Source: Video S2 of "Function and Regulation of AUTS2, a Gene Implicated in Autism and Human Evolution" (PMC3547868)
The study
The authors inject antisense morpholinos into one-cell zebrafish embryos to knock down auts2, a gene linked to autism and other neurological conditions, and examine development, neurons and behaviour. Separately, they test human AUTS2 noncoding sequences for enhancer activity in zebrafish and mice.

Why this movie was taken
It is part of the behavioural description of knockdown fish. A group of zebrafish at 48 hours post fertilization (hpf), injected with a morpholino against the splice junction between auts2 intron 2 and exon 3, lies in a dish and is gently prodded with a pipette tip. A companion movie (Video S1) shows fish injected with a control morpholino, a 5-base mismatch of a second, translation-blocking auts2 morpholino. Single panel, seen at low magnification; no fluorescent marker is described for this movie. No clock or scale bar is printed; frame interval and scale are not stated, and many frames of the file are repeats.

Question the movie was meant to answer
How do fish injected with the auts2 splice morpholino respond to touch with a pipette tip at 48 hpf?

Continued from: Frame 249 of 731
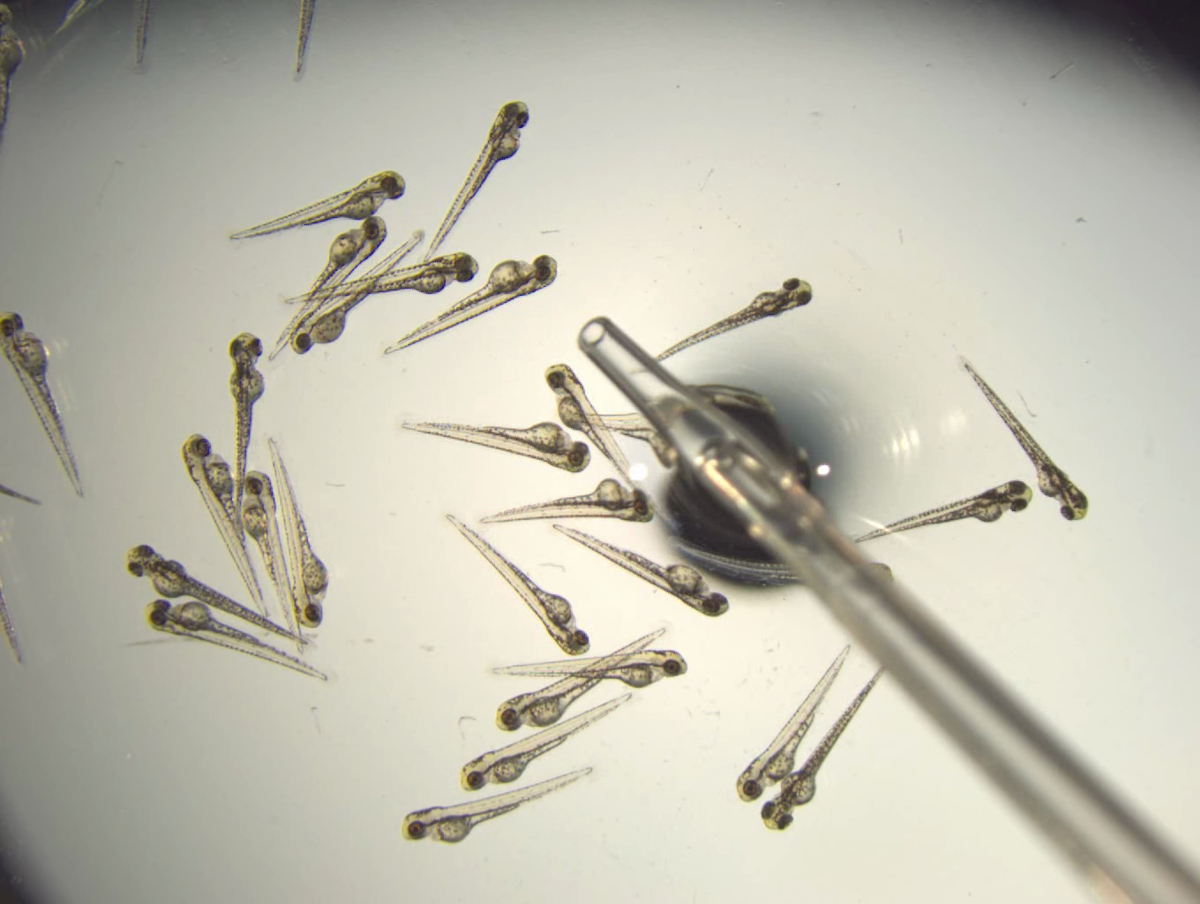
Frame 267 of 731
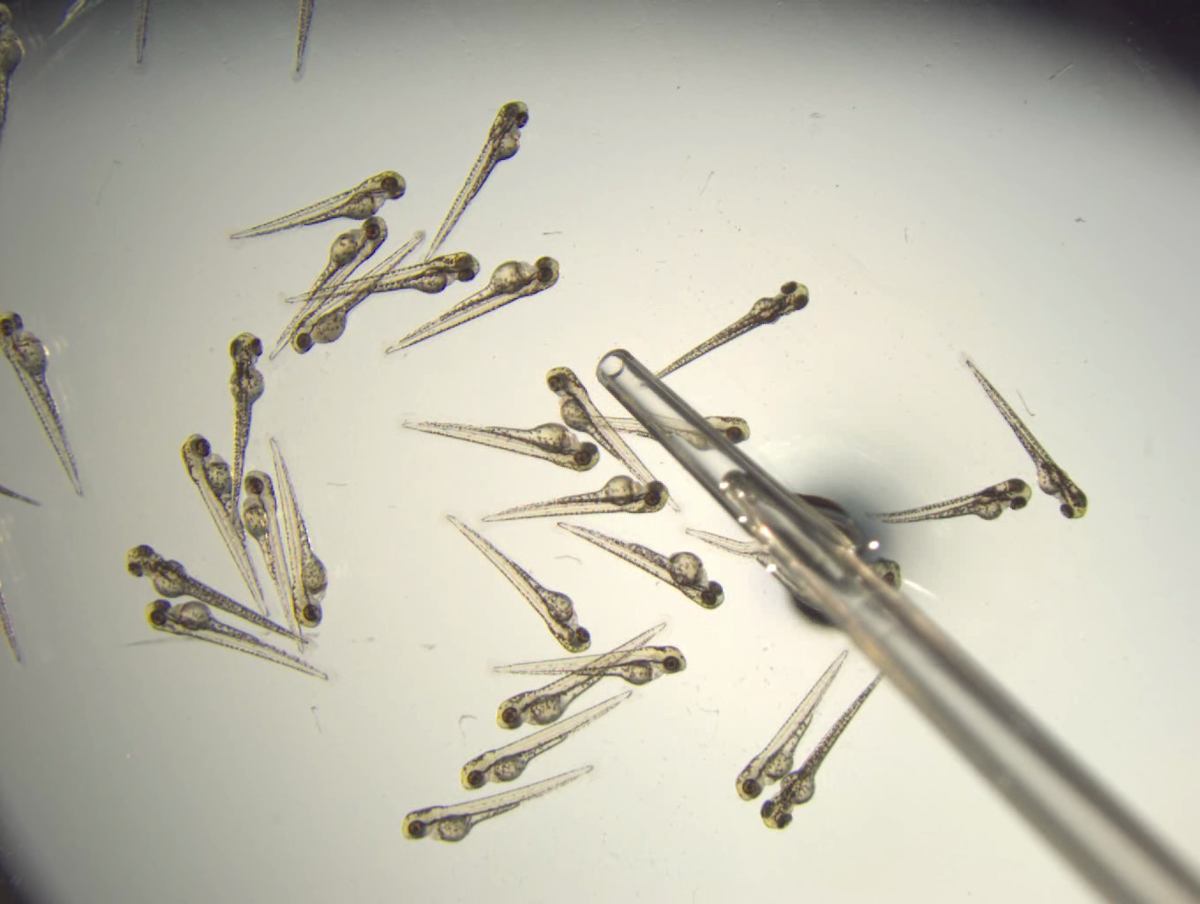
The fish remain at rest and no escape circuit is visibly engaged, because the pipette only draws back a little through the water and pushes no animal. The fish lying crosswise under the shaft comes back into clearer view, head and trunk in place. A second one, deeper under the shaft, shows its head on one side and its tail on the other, so neither swam off while hidden. Small shifts in nearby fish follow the moving water surface and need no muscle contraction.

The deeper fish also settles the earlier curved outline: its visible tail looks much straighter now that the distorting surface has moved, so refraction had made its relaxed trunk look bent. The shaft passes above these fish and may never touch their skin, so their silence shows only that nearby movement of the pipette and water does not set off swimming. It adds nothing firm about touch sensing, and repeated frames make this a brief test.

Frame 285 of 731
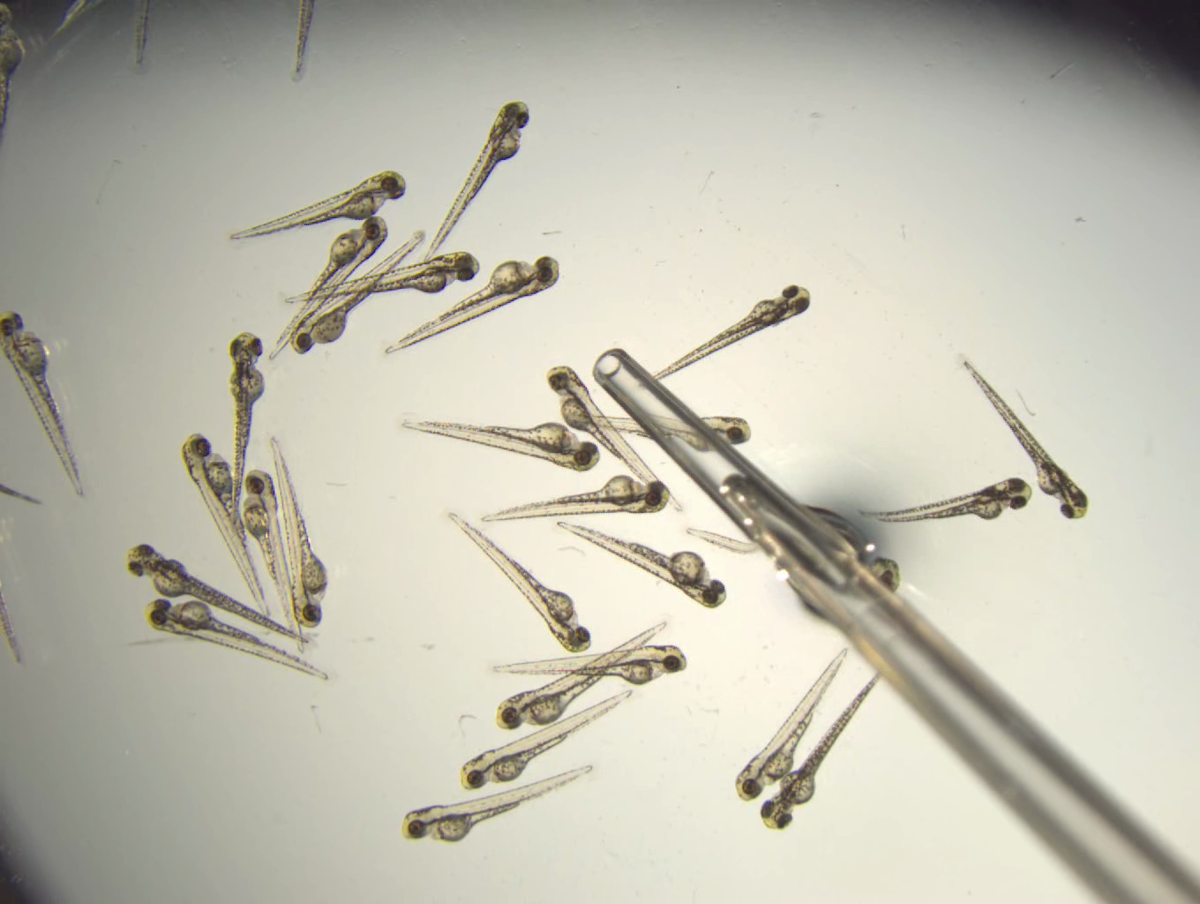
The fish stay at rest, and no touch circuit is visibly driven, because the pipette barely moves and pushes no animal. The fish partly hidden beneath the shaft keeps its head on one side and its tail on the other, and the central group and outlying clusters hold their places, so no swimming bout has carried any fish away. More of one fish's tail shows beside the shaft while its head stays put, which fits the distorting water surface shifting off it rather than muscle contraction.

With no new contact demonstrated, this quiet adds nothing to the case for a touch defect, since resting fish of this age are usually motionless. It does show that the fish moved by the earlier push have still not produced a delayed bout, although the repeated frames leave that delay unmeasured.

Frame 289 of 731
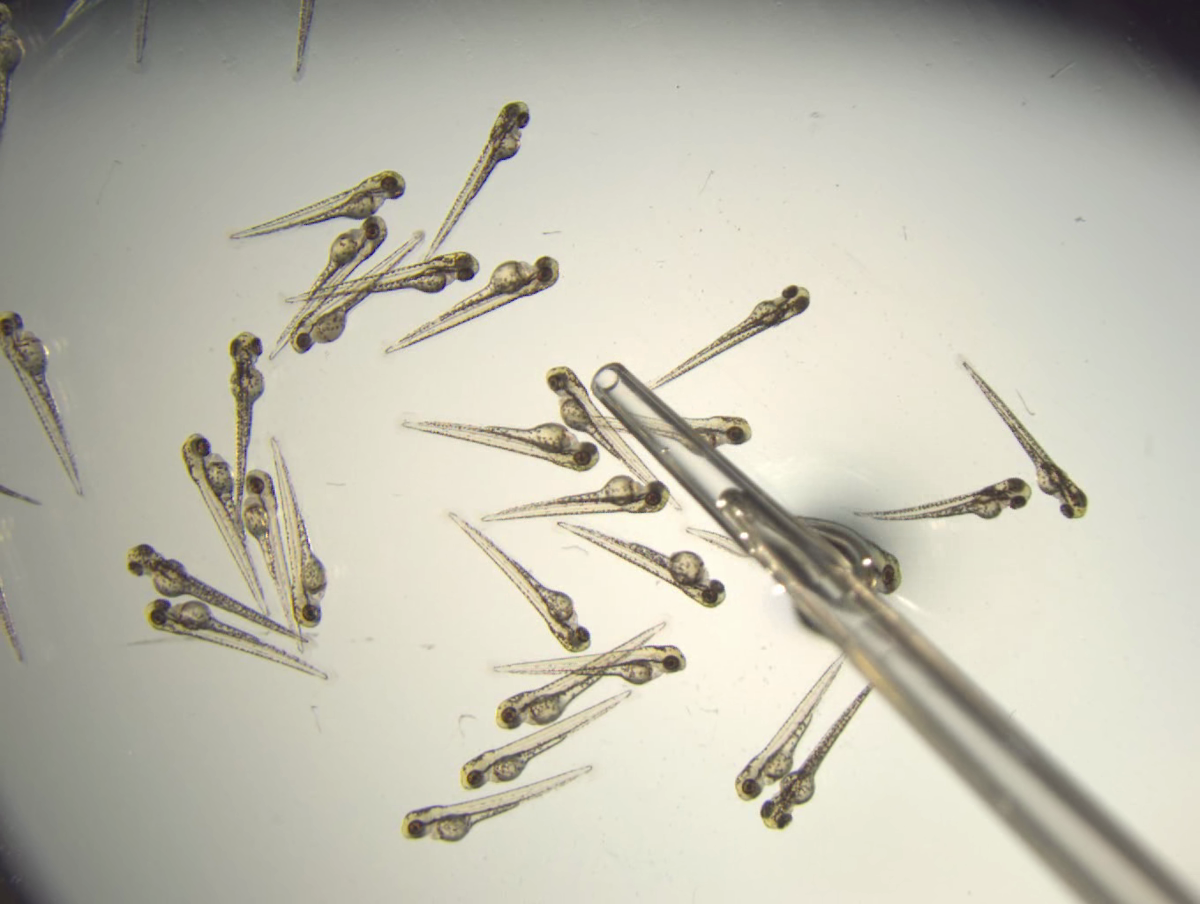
The fish remain at rest, and none produces a swimming bout as the pipette shifts slightly and its tip comes close beside the head and yolk of one fish in the central crossed pair. That fish keeps its position with a straight trunk, so there is no sign that the tip has yet pressed its skin and excited trigeminal or Rohon-Beard endings.

The fish beneath the shaft shows more of its head, with an arched outline leading away from it, but its tail on the other side has hardly moved. The arch appeared as the curved water surface shifted over it, so refraction explains it better than an escape bend, which would normally be followed by displacement. No new touch response can be judged here. The earlier tail push remains the strongest evidence for a missing escape.

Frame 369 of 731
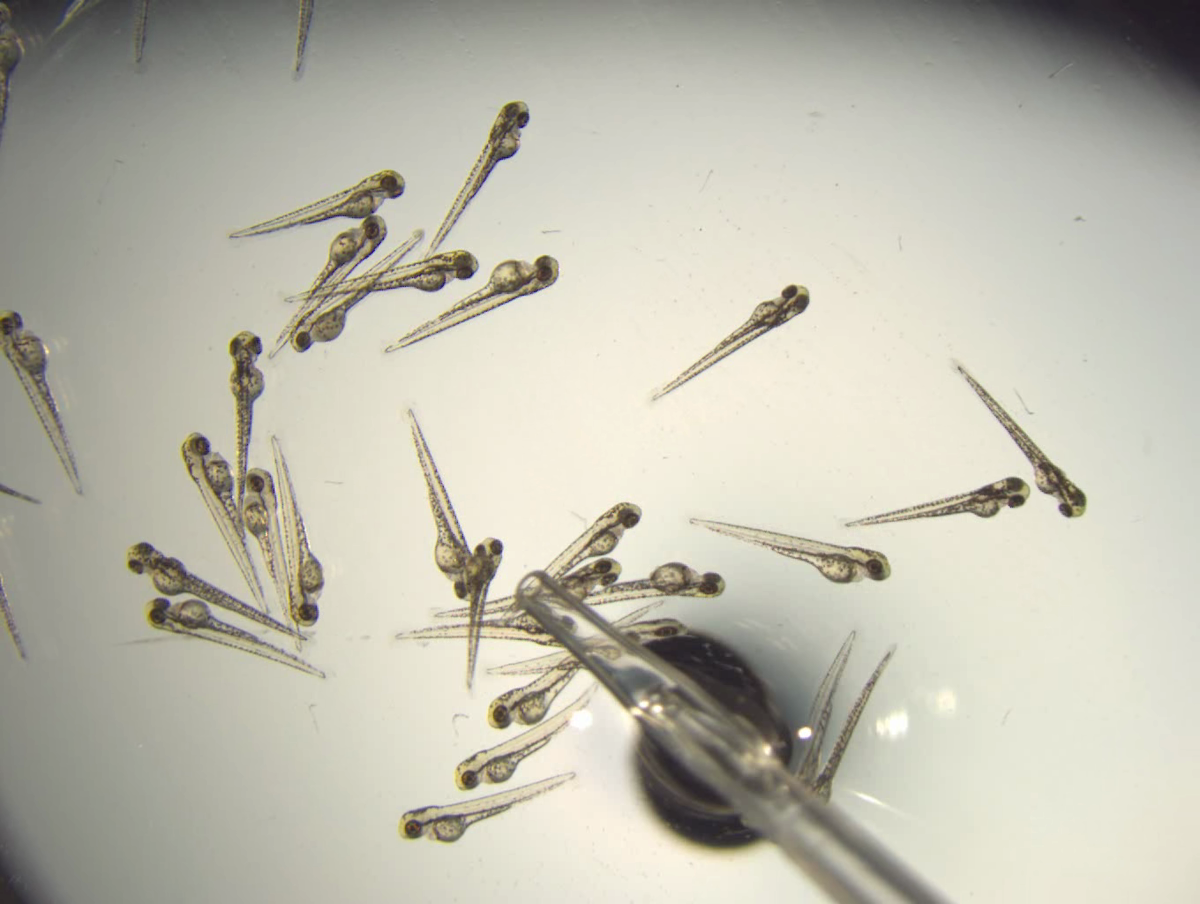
The central fish are now pushed bodily by the pipette, and none swims away. This extends the missing escape to about six more animals. As the tip sweeps through the crossed pair, one fish is carried along head-up with its tail pointing ahead of the sweep, while a neighbour pivots about its nearly fixed tail as its head is pushed aside. Another pivots about its head as its tail is pushed round, and the rest are packed together along the shaft. Their trunks stay nearly straight and their displacement keeps pace with the pipette, so this is passive transport without visible axial contraction.

Because heads and yolks are shoved along, trigeminal endings as well as Rohon-Beard endings were probably stimulated, although some fish may have been pushed only by neighbours. Failure after contact on different body regions makes a fault confined to one sensory population less likely, but central, motor or muscle defects all remain possible. Their clear tissue argues against dead, necrotic animals. The fish that looked arched is now uncovered and straight, confirming refraction.

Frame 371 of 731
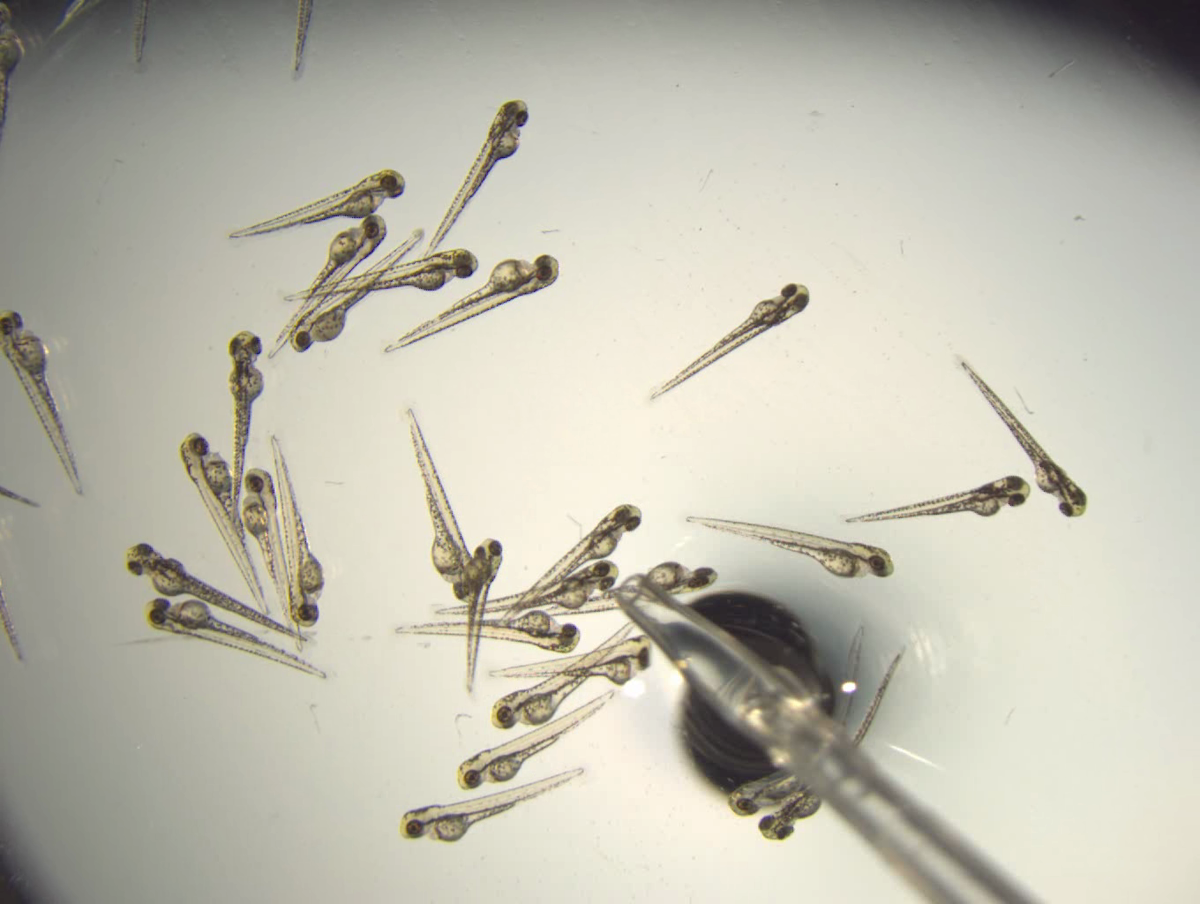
The fish that were just pushed together stay where the pipette left them as the tip slides off, so the end of the push triggers no bend or swimming bout. The fish hidden under the tip is now uncovered, its head and yolk intact and its trunk straight. The animals packed around it keep nearly the same places, one perhaps rolled slightly about its long axis, which needs no muscle contraction. This supports passive transport: these fish were not simply being held down while trying to escape. Only a couple of frames separate the views, so a delayed response is not ruled out.

The tip now lies over or against the yolk and trunk of the next fish, which has shifted only slightly and has not swum away. Contact there would excite Rohon-Beard endings, but it is not proven. The fish beside the shaft appears shifted, probably because the curved water surface moved with the pipette. Two heads revealed beneath the shaft show that those fish have not fled either.

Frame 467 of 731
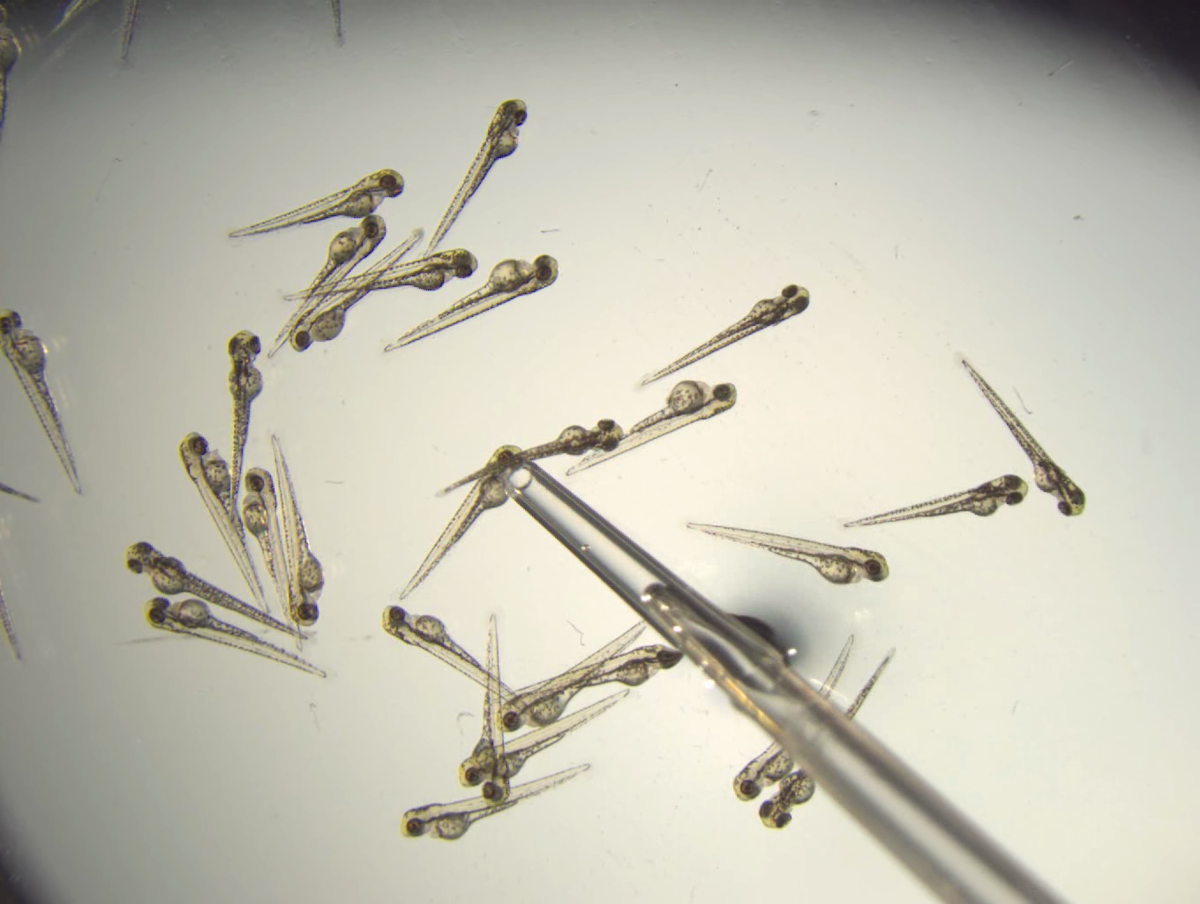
Contact with the packed group now sets off real motor output, and it starts well away from the tip. While the tip presses against one fish's head, the first fish to move lies on the far side of the group, about 1.4 body lengths away: it flips round, blurred, while the fish at the tip and those between have hardly shifted. By the next distinct view all six fish of the group are moving or displaced, several of them curved or blurred, and two others turn through at least a right angle. The first mover then swims head-first with its tail bending, about three body lengths past resting fish and out of view. Fish lying just outside the group barely move, so a water jet is a poor explanation: axial muscle is contracting. The push was probably relayed through touching bodies, though a delayed response to earlier contact is possible.

These same fish were pushed a little earlier without swimming, yet they evidently have working spinal motor output and trunk muscle. A raised threshold or unreliable initiation now fits better than a complete block.

Apart from the swimmer they stop close by. As the tip advances again it shoves three of them, their trunks at most slightly bowed, and none of those swims off.

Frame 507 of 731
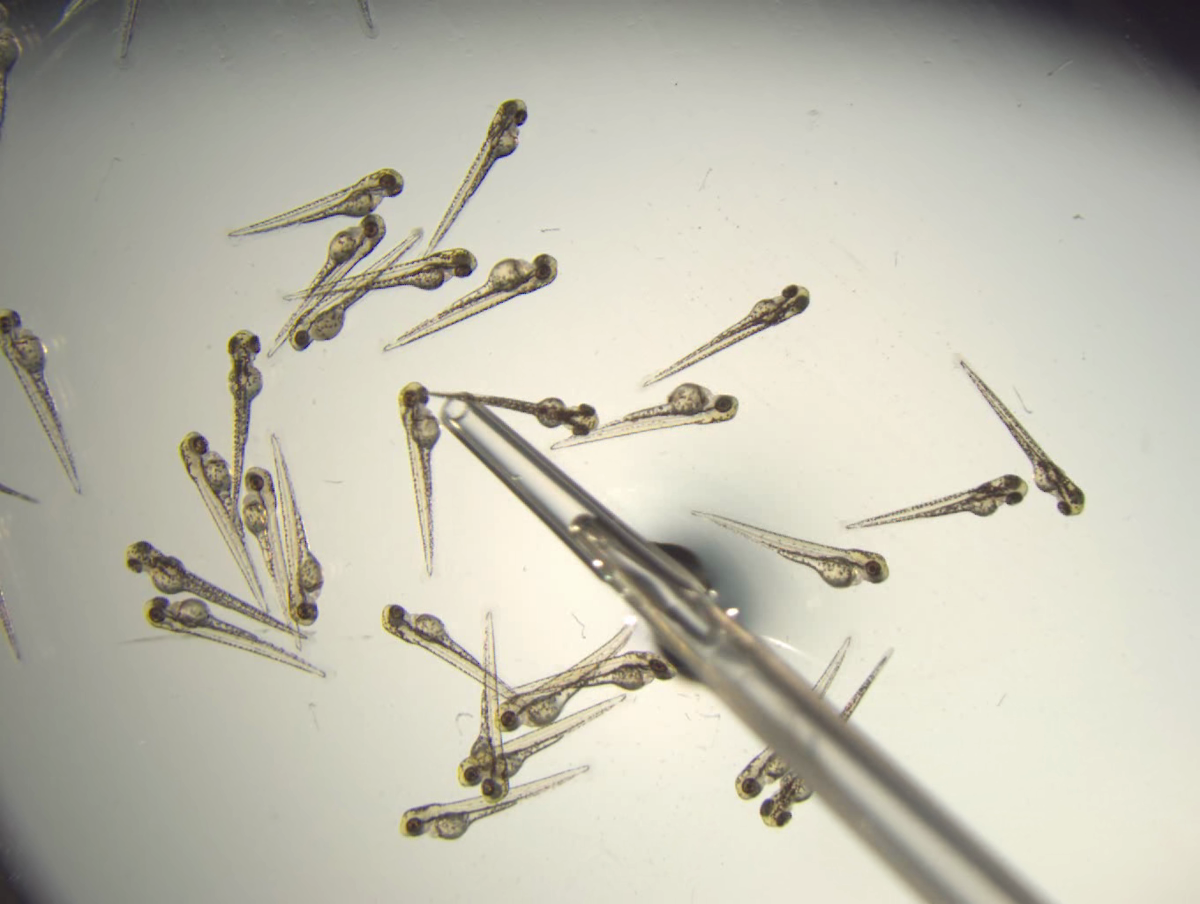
The two fish in the pipette's path again fail to escape, even though one is pushed by the head and the other is swept round by its tail. The first fish's head and yolk are driven ahead of the tip while its tail end moves much less. The second fish pivots the other way, its tail carried along while its head stays nearly in place, and the third fish beside it is only nudged round. Their trunks stay nearly straight and they turn only while the tip advances. When it backs off slightly, both stay where they were left, with no late bout.

Trigeminal endings in one fish and Rohon-Beard endings in the other were therefore probably pressed without recruiting swimming. Both came out of the group that had just scattered, so the same animals that moved with their groupmates now fail to respond. That fits unreliable initiation or a raised threshold better than a complete motor block. They have been pushed repeatedly, however, so habituation or fatigue could contribute, since repeated touch briefly suppresses this escape in older larvae [PMC6449028], and a slow push is a weaker trigger than a flick. Untouched fish remain at rest.

